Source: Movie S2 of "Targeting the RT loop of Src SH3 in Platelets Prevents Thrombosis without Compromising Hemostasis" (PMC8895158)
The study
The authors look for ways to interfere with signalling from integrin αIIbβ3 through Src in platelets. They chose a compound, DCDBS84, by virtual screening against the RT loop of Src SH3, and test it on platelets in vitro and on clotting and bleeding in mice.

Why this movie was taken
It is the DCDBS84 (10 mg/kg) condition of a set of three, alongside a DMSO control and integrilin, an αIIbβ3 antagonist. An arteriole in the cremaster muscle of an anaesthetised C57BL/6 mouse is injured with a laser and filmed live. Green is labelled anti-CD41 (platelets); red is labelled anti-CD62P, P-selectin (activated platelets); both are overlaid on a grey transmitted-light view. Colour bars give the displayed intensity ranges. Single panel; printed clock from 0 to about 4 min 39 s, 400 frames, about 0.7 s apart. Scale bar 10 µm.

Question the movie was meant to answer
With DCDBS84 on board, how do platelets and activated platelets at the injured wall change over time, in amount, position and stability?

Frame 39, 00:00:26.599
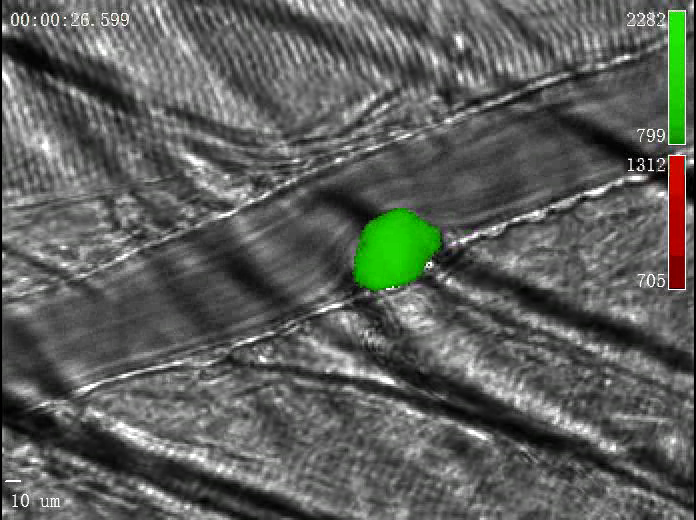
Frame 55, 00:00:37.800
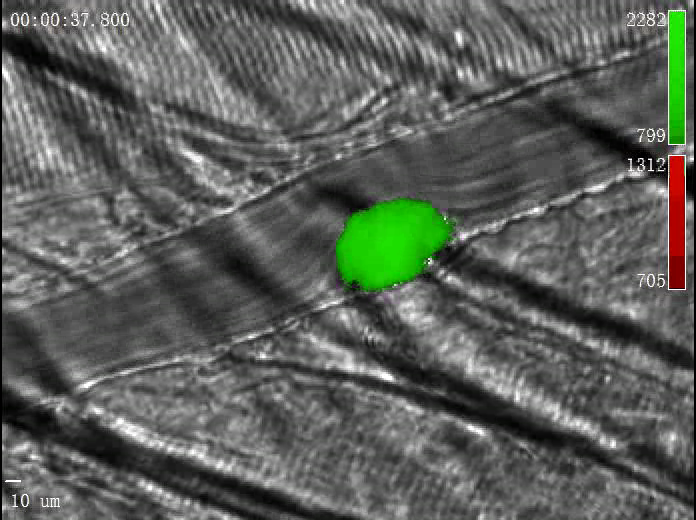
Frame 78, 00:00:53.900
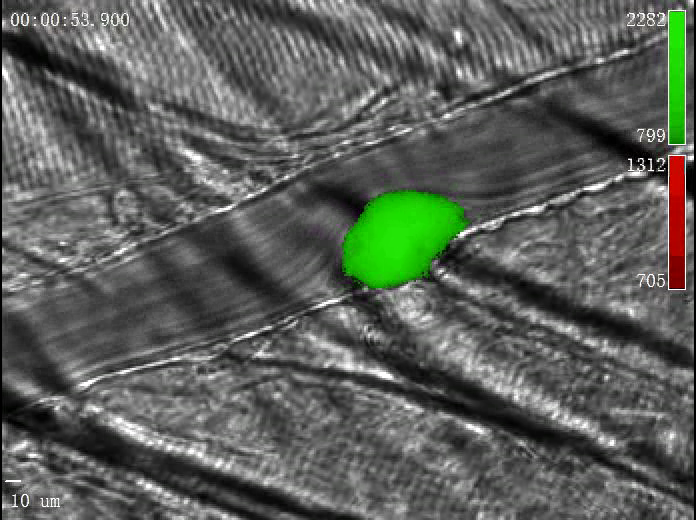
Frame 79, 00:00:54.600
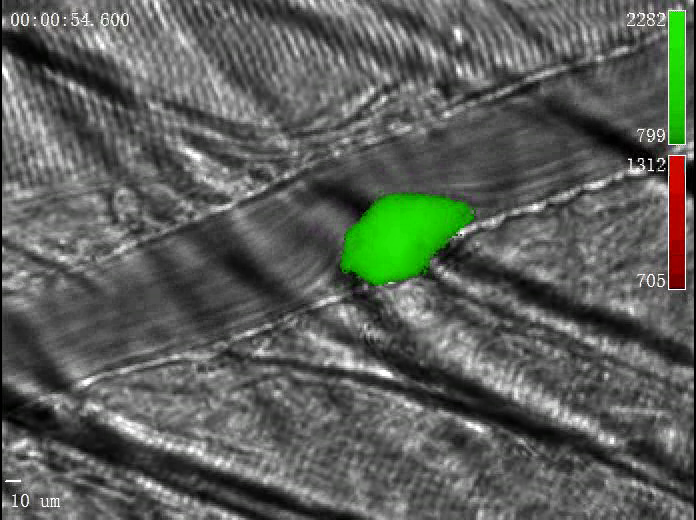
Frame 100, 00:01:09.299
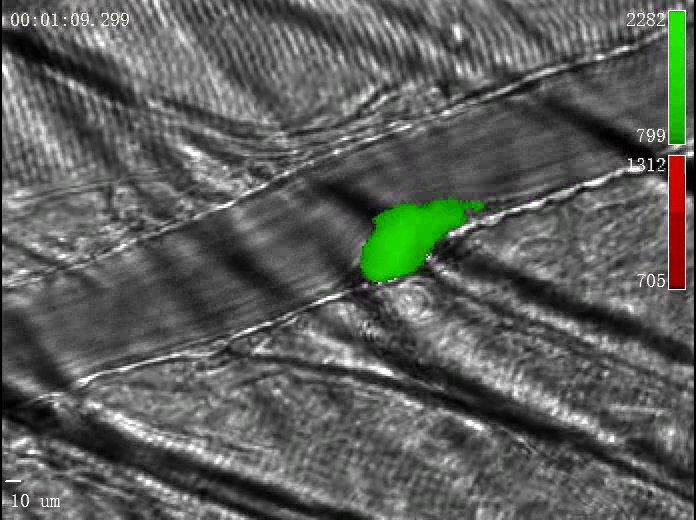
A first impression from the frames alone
Shell platelets leave in repeated load-and-release cycles, as strings and whole clumps, while the base never moves. Seen: the thrombus grows to a large dome, loses platelets through a downstream taper by about 69 s, regrows to a second peak near 88 s, then sheds again. The notes record whole clumps free in the lumen at about 105.7 and 139 s and a streamer lost at 158 s. The material lost carries no CD62P above threshold. Known: shells of untreated laser thrombi also shed. Inference: capture is intact but bonds between shell platelets fail once drag passes a cohesion limit, as weak αIIbβ3 outside-in signalling through Src could produce. Release of multicellular pieces suggests a weak plane between shell and core rather than uniform erosion of single cells.

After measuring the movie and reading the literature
Drug-treated clot repeatedly sheds platelet clumps downstream
In one vessel of a mouse given the Src-targeting compound, a clot on the wall repeatedly grows and then loses tails and whole clumps of platelets to the flow while its base stays put, which fits the loose, easily detached clots the authors themselves describe.

A platelet clot in flowing blood has an activated, P-selectin-positive core and a looser shell. Does the shell of this DCDBS84-treated clot leave in cycles, and why? Cause cannot be tested here: there is one vessel per condition, no measured flow and no fibrin label.

The shedding is real in this one clot. CD41 area peaks at 9,983 px at 50 s, falls below 6,000, recovers to about 8,900 at 87 s and declines again. Up to frame 228, losses separated by regrowth number 10 if each must exceed 3% of peak, and 4 at 8%. Six free pieces of at least 100 px appear downstream; the two largest, 540 and 672 px, coincide with loss of the tail, and no P-selectin was detected above threshold in the pieces. Wall attachment holds within 2.4 px SD after drift correction, and sharpness does not follow area.

Some of the first reader's account does not hold. The first large loss, at 52 s, comes mainly from the upstream and lumen face; six other measured events are downstream. The proposed weak plane between shell and core came out against: no core is displayed during early releases, and in four later events the lost pixels lie a median 40-66 px from P-selectin. The shell tears within itself. Nor is there one critical height.

The DMSO clot has 2 episodes at 3% against 10, and no free piece of at least 60 px, though less downstream lumen is in view. It does lose a tail at 114 s, and at a looser cut-off the contrast is only 6 drops against 18. Integrilin prevents a dome. This fits weak cohesion but cannot separate drug from vessel.

The paper already draws the main conclusion: DCDBS84 aggregates look loosely packed and less resistant to detachment. Its Figure 4 supports weak consolidation with normal fibrinogen binding, yet shows no significant loss at 1,500 per s, the rate it assigns to arterioles. Figures 5, 6 and S6 do not plot emboli or regrowth. Mice with mutated beta3 tyrosines behave alike: loose thrombi detach, and in the same laser model one mutant clot sheds continuously while its P-selectin core scarcely shrinks.

I judge the observation confirmed, the drug mechanism about even odds and untested here, and the shell-core plane unsupported. What is left as new is descriptive. Counting emboli in the roughly 30 recorded thrombi per group, at matched flow, would test it.

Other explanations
1. Ordinary shell shedding of a laser thrombus, not due to the drug (35%). For: the DMSO clot also loses a tail at 114 s and falls from 15,819 to about 10,200 px; 6 DMSO windows at 4%. Against: fewer, smaller losses and no clumps in the only control.
2. Higher local drag from calibre, flow or occlusion (about 25%, overlaps with 1). For: the dome spans about 85 of roughly 110 px of lumen; flow unmeasured. Against: the DMSO clot extends about 104 px across its vessel without repeated breakage.
3. Small injury with little thrombin or fibrin (15%). For: small CD62P area. Against: nothing measurable, no fibrin label.
4. Focus, drift or threshold flicker (3%). For: steps at 162.4 and 234.5 s. Against: free pieces seen, r = -0.08.
5. Pieces are passing circulating aggregates (3%). Against: the two largest appear as the tail is lost (frames 151-153, 199-201). The four smaller pieces were not individually matched to a loss.

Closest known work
PMC8895158 (source, opened): same movie, same conclusion of loose, easily detached aggregates; no embolus counts.
PMC10771506 (opened), nearest outside the source: same laser-injured cremaster assay with CD41 and P-selectin; one diYF clot embolises at peak flow load, then sheds continuously while its P-selectin core hardly shrinks; one WT clot deforms without shedding. Differs: genetic lesion, modelled forces.
PMC5576334 (opened): diYF mice form loose thrombi that detach in large pieces, repeatedly in about 30% of thrombi when WT mice receive diYF platelets; differs in lesion, arteries and scale.
PMC4459659 (opened): RGT peptide against Src-beta3 gives thinner thrombi under high shear in vitro; no embolus imaging in vivo.
Left as new: only the timing, size and break site of clumps in one drug-treated clot.

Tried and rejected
Focus or drift as cause: rejected. Fixed release height: not found (at frame 172 the detector's time point showed area rising, so that entry is weak). Shell-core failure plane: not supported. Counting 17 windows as 17 events: dropped after the threshold test. Sizes in micrometres: abandoned, since the 10 um bar is 15 px here and 31 px in DMSO, while striations here repeat every 9.5 px, 6.3 um by the printed bar and about 3 um by the DMSO scale; the bar may be about twofold wrong. A first analysis script failed and was rerun.

